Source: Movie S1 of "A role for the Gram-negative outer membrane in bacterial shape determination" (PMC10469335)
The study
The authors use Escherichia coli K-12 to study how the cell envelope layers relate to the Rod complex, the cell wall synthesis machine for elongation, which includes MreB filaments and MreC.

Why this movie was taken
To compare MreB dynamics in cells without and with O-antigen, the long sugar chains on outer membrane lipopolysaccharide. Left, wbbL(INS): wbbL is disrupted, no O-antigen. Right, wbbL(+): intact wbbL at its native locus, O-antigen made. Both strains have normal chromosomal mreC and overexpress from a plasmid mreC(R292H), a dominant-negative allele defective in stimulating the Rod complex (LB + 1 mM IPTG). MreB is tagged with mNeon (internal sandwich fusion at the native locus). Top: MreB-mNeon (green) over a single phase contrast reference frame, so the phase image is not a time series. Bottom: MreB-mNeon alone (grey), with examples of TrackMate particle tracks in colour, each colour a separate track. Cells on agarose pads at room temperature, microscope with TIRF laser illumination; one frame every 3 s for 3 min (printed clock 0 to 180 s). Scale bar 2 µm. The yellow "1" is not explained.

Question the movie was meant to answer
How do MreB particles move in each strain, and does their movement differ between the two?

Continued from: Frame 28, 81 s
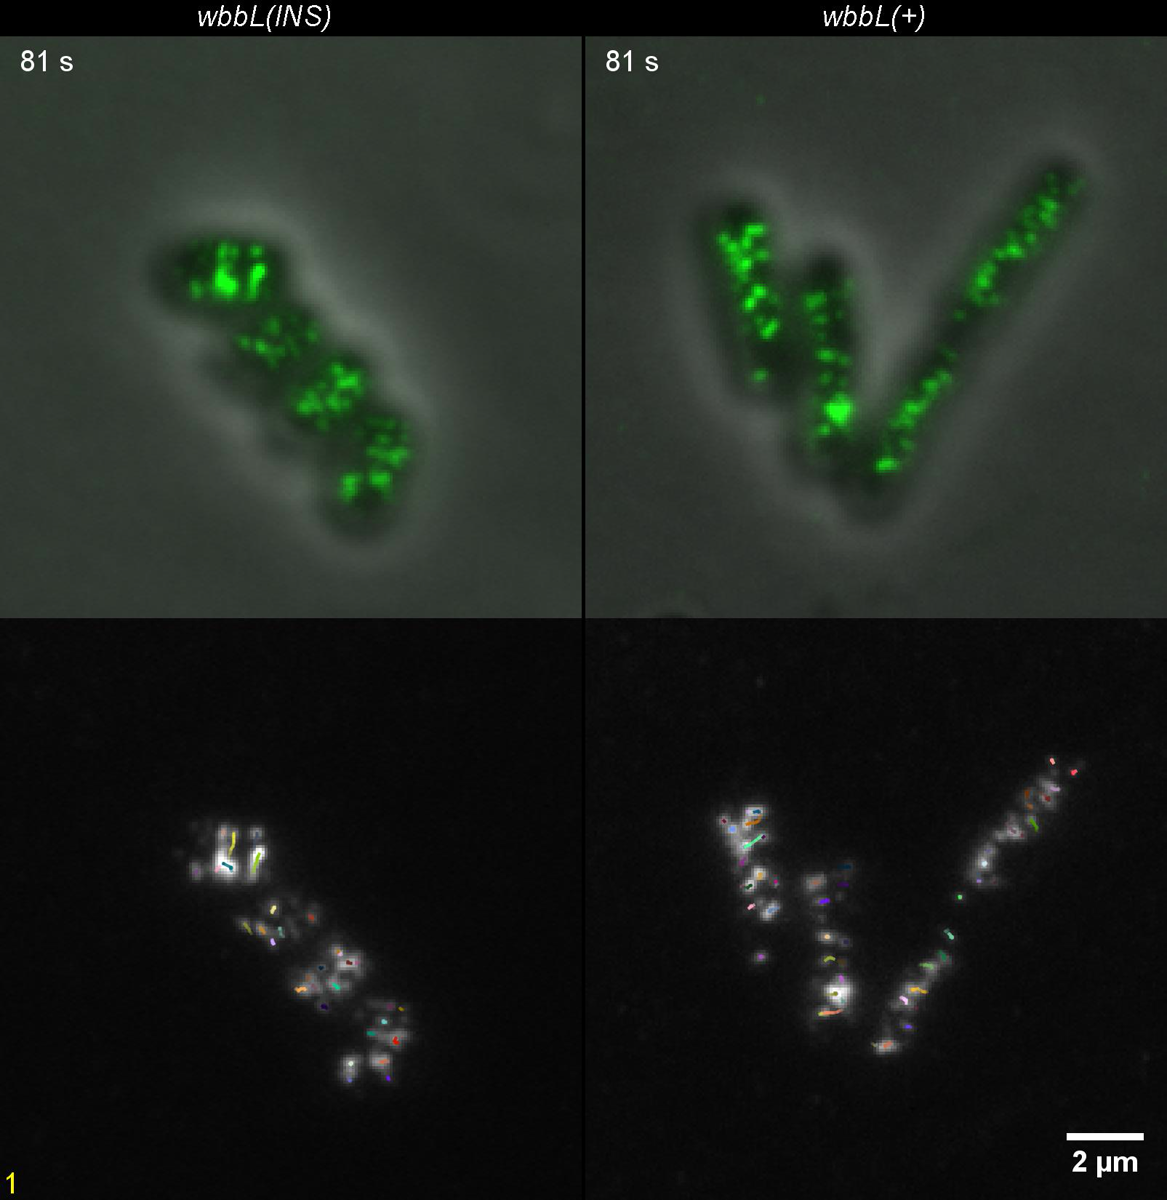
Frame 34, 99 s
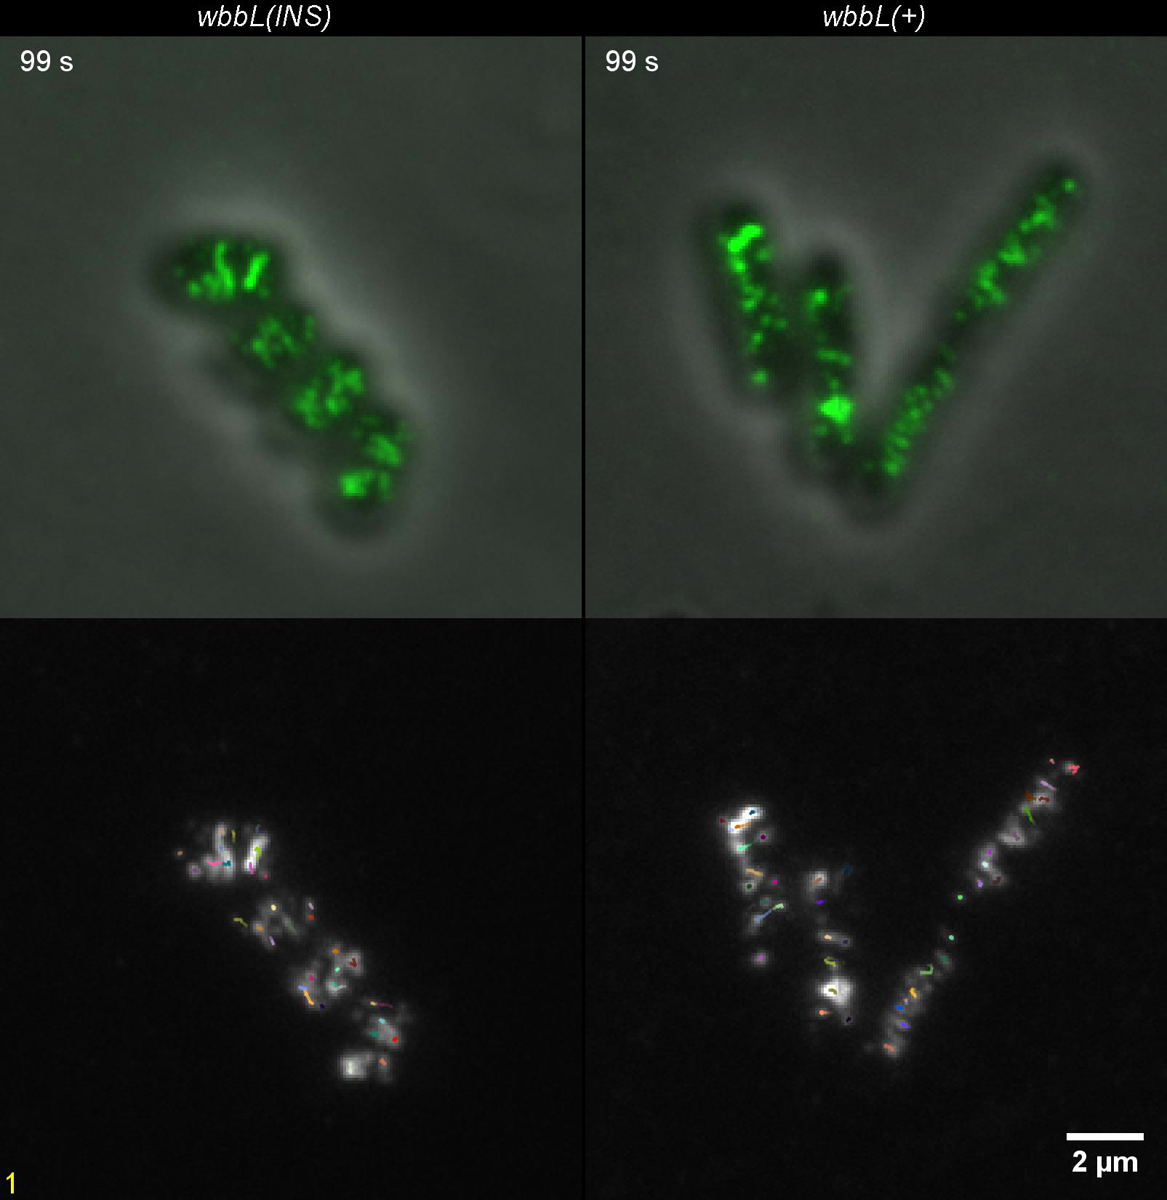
Transport and filament rearrangement together shape MreB in the wbbL(INS) end cell. The bright patch and bent bar have spread back into two crosswise bars, roughly where the earlier bars lay. One of the two long-tracked particles has reached the edge and left only a fading track, probably having rounded out of view, while the other has stopped mid-bar as a new particle starts along the same bar behind it. Successive particles sliding along one path would rebuild a bar in one place, though assembly and merging within a bundle could contribute. The other three cells are no longer only dots and stubs: short tracks of about 0.3-0.6 µm appear in each, in differing directions, so limited movement is not confined to the end cell.

In the wbbL(+) left rod, an elongated spot has parted into two, and the pieces move away from each other obliquely across the rod, one toward the edge facing the middle rod and one toward the opposite edge. Each has gone about 0.3-0.4 µm, so filaments that lay together were probably drawn apart by separate complexes. Near that rod's upper pole, separate spots gather into a bright crosswise bar within about 10 s, while the middle rod's focus stays put, so clustered and travelling MreB coexist in wbbL(+) too.

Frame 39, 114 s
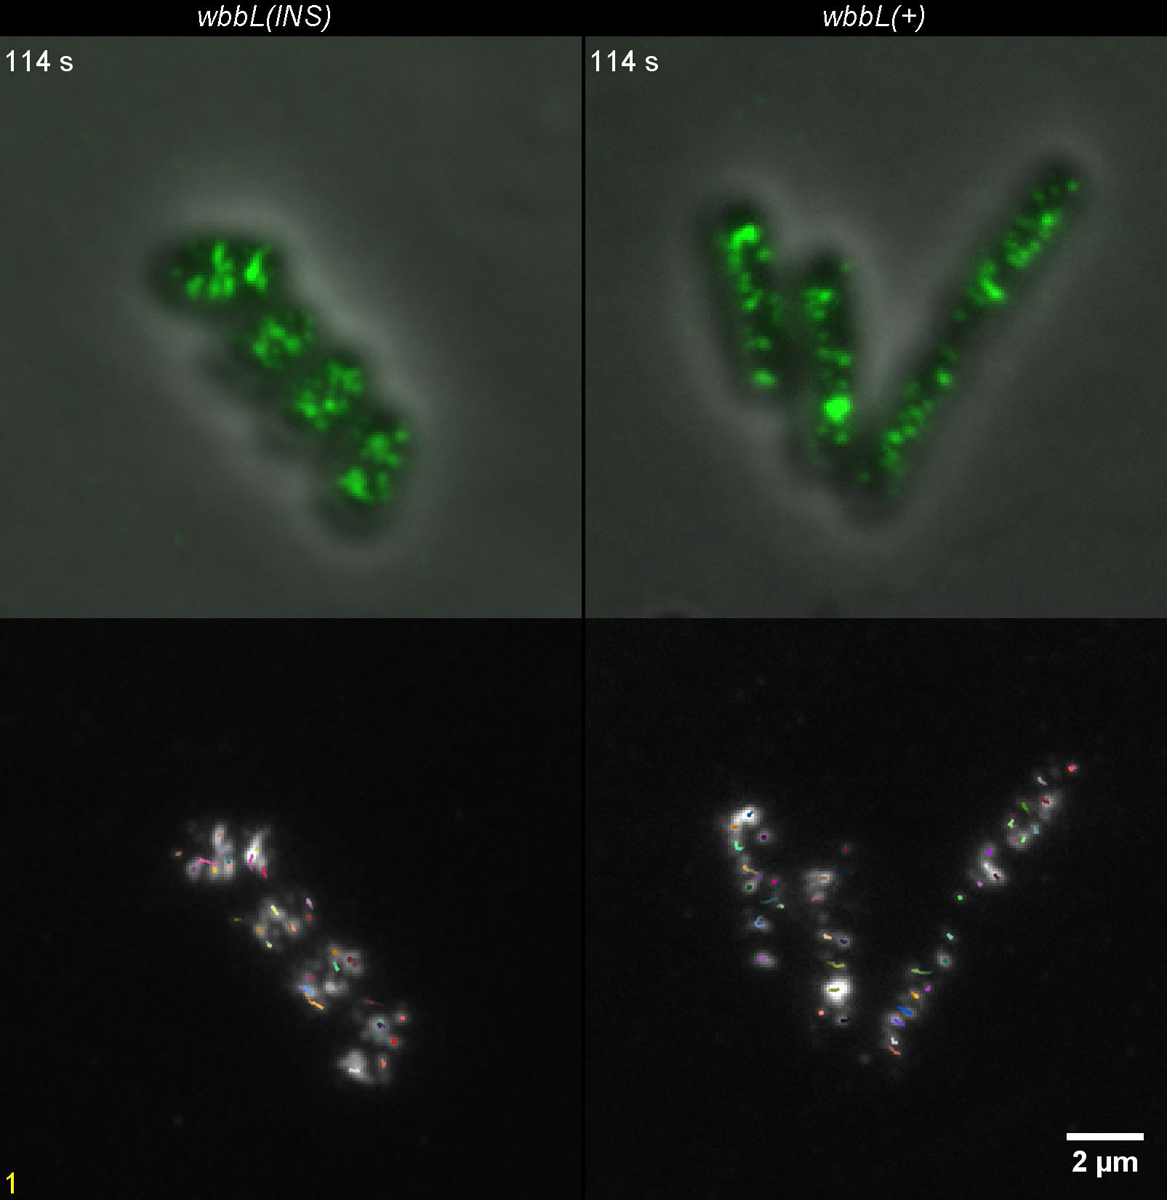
Some Rod complexes in the wbbL(+) rods keep moving around the circumference, probably driven by ongoing wall insertion. In the lower half of the longest rod, two MreB tracks are now crosswise dashes of about 0.4 µm, one grown from a dot within 15 s at roughly 15-25 nm per second. The two left-rod particles that parted have different fates. One fades at the edge facing the middle rod, probably having rounded out of the TIRF layer, while the other reaches the opposite side of the visible surface and turns back across the rod. A filament may switch direction, perhaps because a different synthase takes over, though a swap between neighbouring filaments would look the same. Filaments also rearrange: a crosswise bar above the middle rod's bright focus separates into two spots, and the left rod's polar bar bends into a hook, while the focus itself stays put.

In the wbbL(INS) end cell, one bar breaks up into shorter pieces, and one short track there runs nearly along the long axis. On the other bar, a particle that started near the edge at about 87 s keeps moving crosswise, about 0.4 µm by now at 10-15 nm per second, so local remodelling and slow transport run side by side. In the other cells, several tracks from 99 s have shortened without long replacements, so movement there appears brief.

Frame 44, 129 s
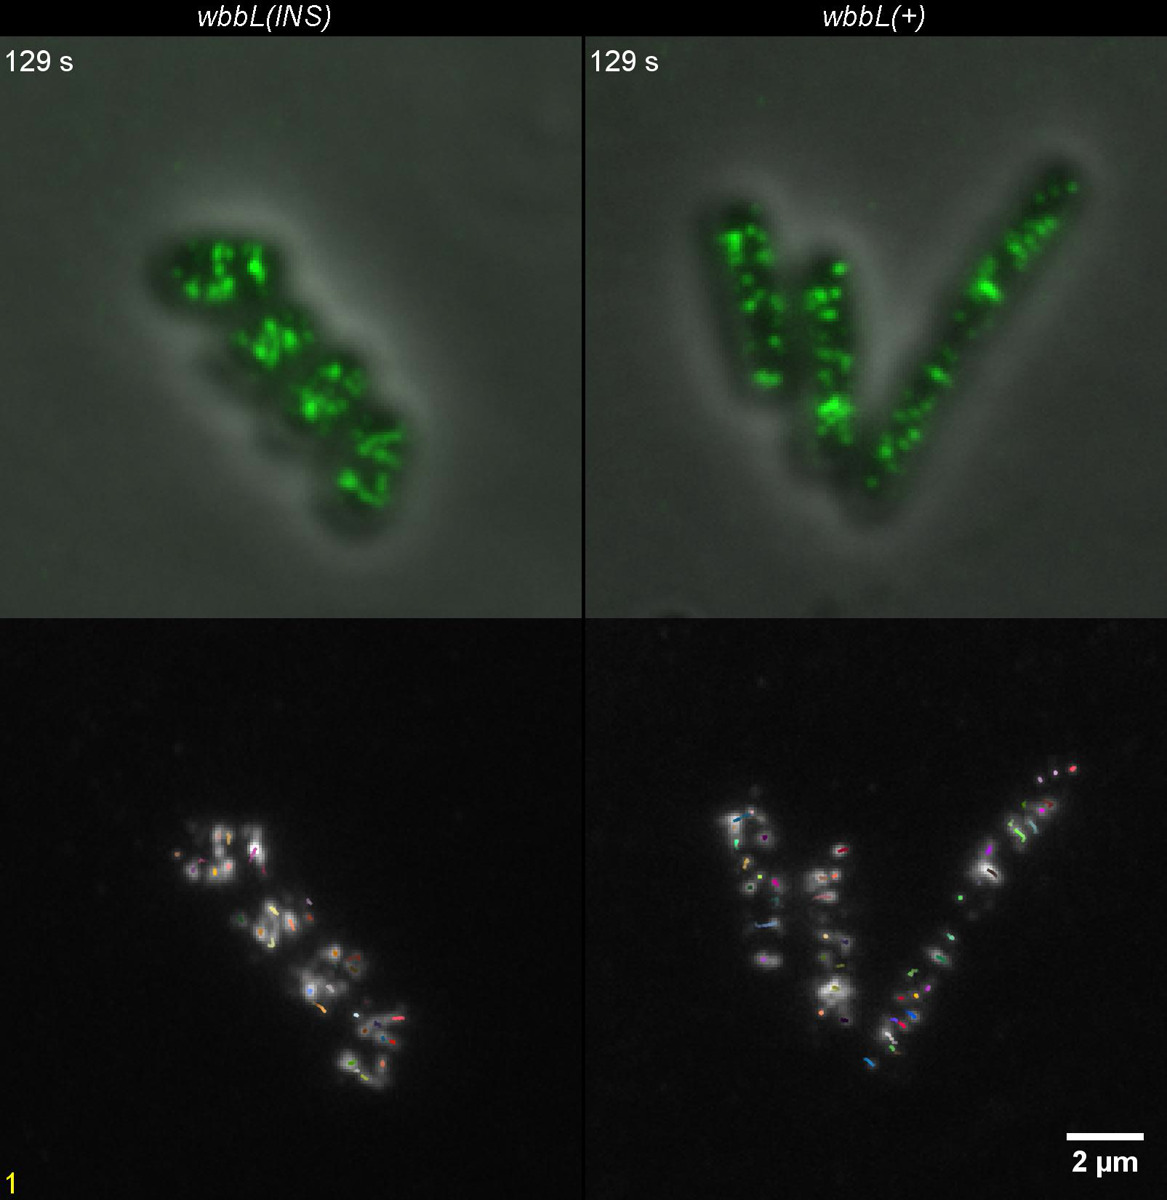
MreB clusters in the wbbL(+) rods come apart while individual particles keep travelling, so clustered filaments are not a permanently stalled pool. The middle rod's bright focus, static until now, loosens over about 10 s into several smaller spots, and the left rod's polar hook also breaks up. Filaments separating as synthesis pulls them apart could explain this, as could disassembly. Below the left rod's middle, the particle that turned back now draws a straight crosswise dash of about 0.6 µm, moving roughly 20-25 nm per second, as expected of an active Rod complex. At the middle rod's upper pole, a faint spot brightens at the edge and leaves a short crosswise track, probably rounding into the TIRF layer.

In wbbL(INS), MreB in the constricting cell, at the other end of the cluster from the end cell, rearranges from spots into slender bars, and one track beside a roughly crosswise bar reaches about 0.3 µm. Bar formation is therefore not peculiar to the end cell, although bar growth could mimic transport. In the end cell, the particle followed from about 87 s has covered some 0.5 µm across the short axis at about 11-12 nm per second. Most other wbbL(INS) particles hardly move.

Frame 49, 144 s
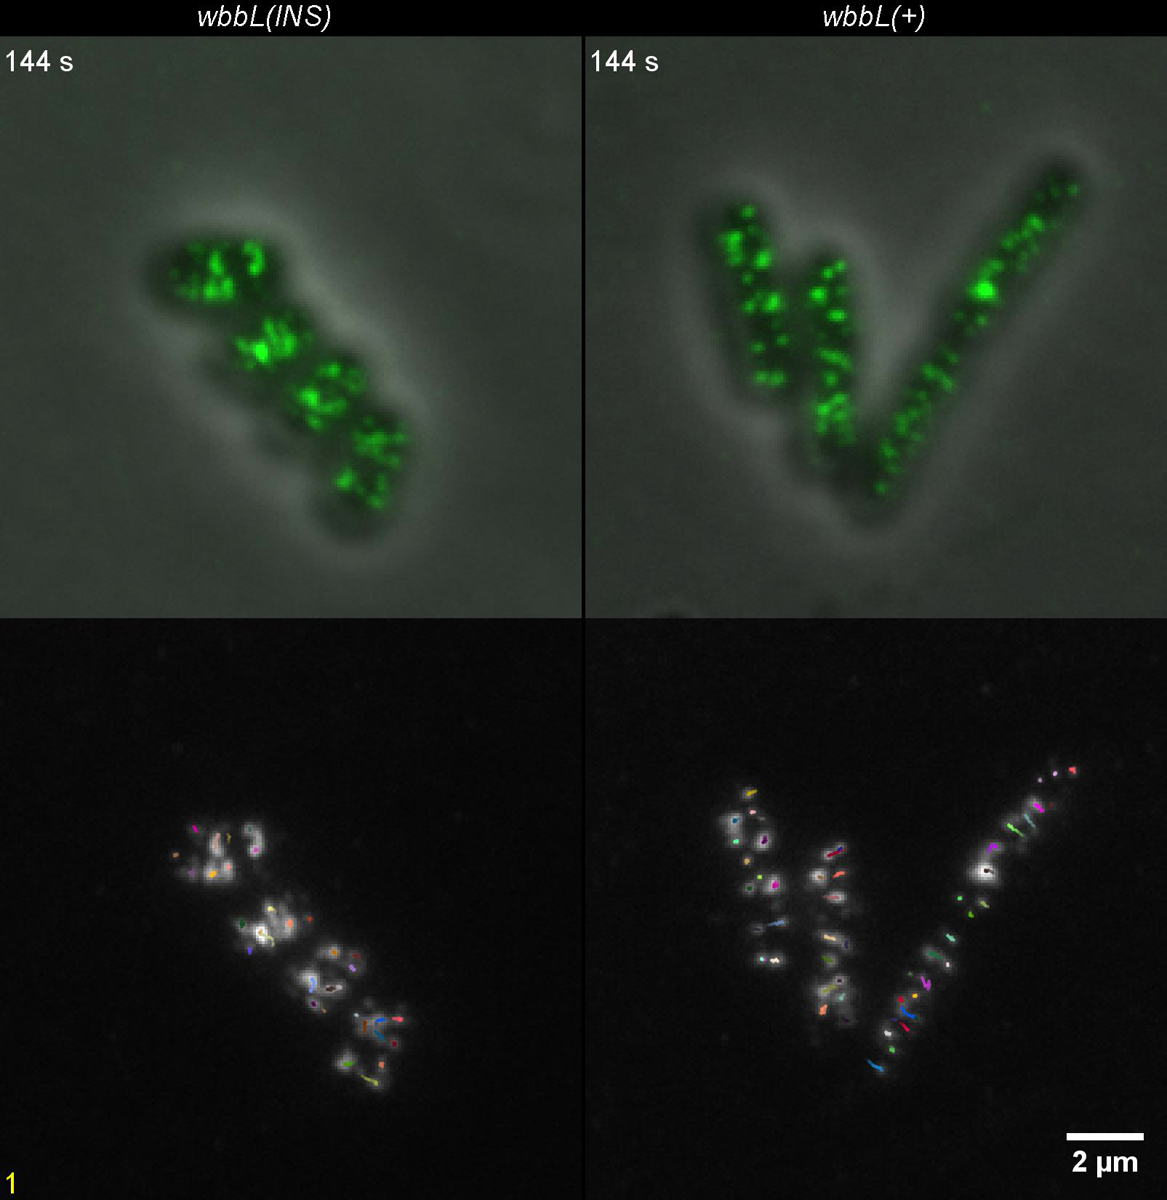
Rod complexes in the wbbL(+) rods keep carrying MreB around the circumference, probably powered by continuing wall insertion. At the longest rod's pole beside its neighbours, a particle moves about 0.3 µm crosswise in 15 s (roughly 20 nm per second), and its spot and track advance together, so this is transport rather than bar growth. At the middle rod's upper pole, the particle that appeared at the edge has continued inward, leaving a crosswise track of about 0.4 µm, which supports its having rounded into view. The middle rod's focus disperses further, and the left rod's lowest bar splits into two spots. The longest rod's mid-cell patch instead tightens without moving, so clustering is reversible.

In wbbL(INS), the constricting cell's bars fragment into spots again. In one of its lobes a particle advances about 0.3 µm across the short axis within 15 s, leaving a crosswise track of 0.4-0.5 µm, so its speed matches the wbbL(+) particles. In the cell adjoining the end cell, MreB gathers into a bright focus in place. Filaments still remodel and occasionally move, but sustained travel remains rarer here than in wbbL(+).

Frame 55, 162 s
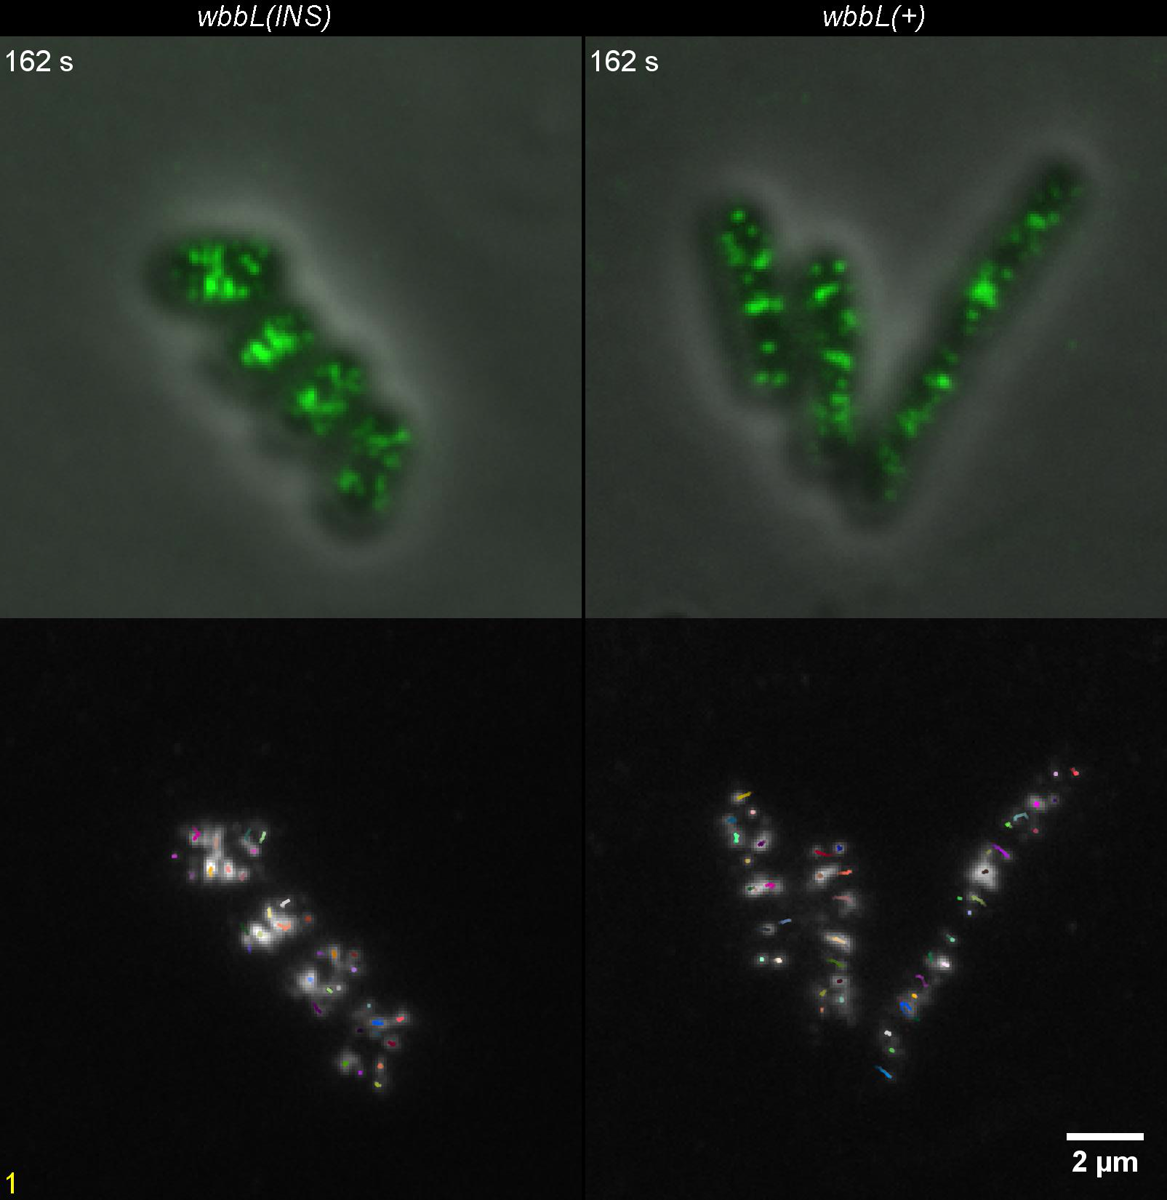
Several Rod complexes in the wbbL(+) rods sustain their movement, which fits continuous wall insertion better than random jitter. At the longest rod's pole beside its neighbours, the particle singled out at 144 s has advanced about another 0.3 µm in the same crosswise direction in 18 s. Its whole path since 114 s is about 0.75 µm, averaging some 16 nm per second for nearly 50 s. The track at the middle rod's upper pole also extends toward the opposite edge, and a new crosswise track forms beside the longest rod's mid-cell patch. Meanwhile MreB gathers into a bright crosswise bar in the left rod and a new focus in the longest rod's lower half, probably as filaments meet or grow.

In wbbL(INS), the constricting cell's crosswise track has shrunk to a stub as its particle stops. In the cell adjoining the end cell, the bright focus resolves into short parallel bars in place, while the end cell loses its curved bar to spots and keeps a few short crosswise tracks. MreB there still assembles and remodels, but fewer particles travel far, suggesting that its complexes less often sustain synthesis.

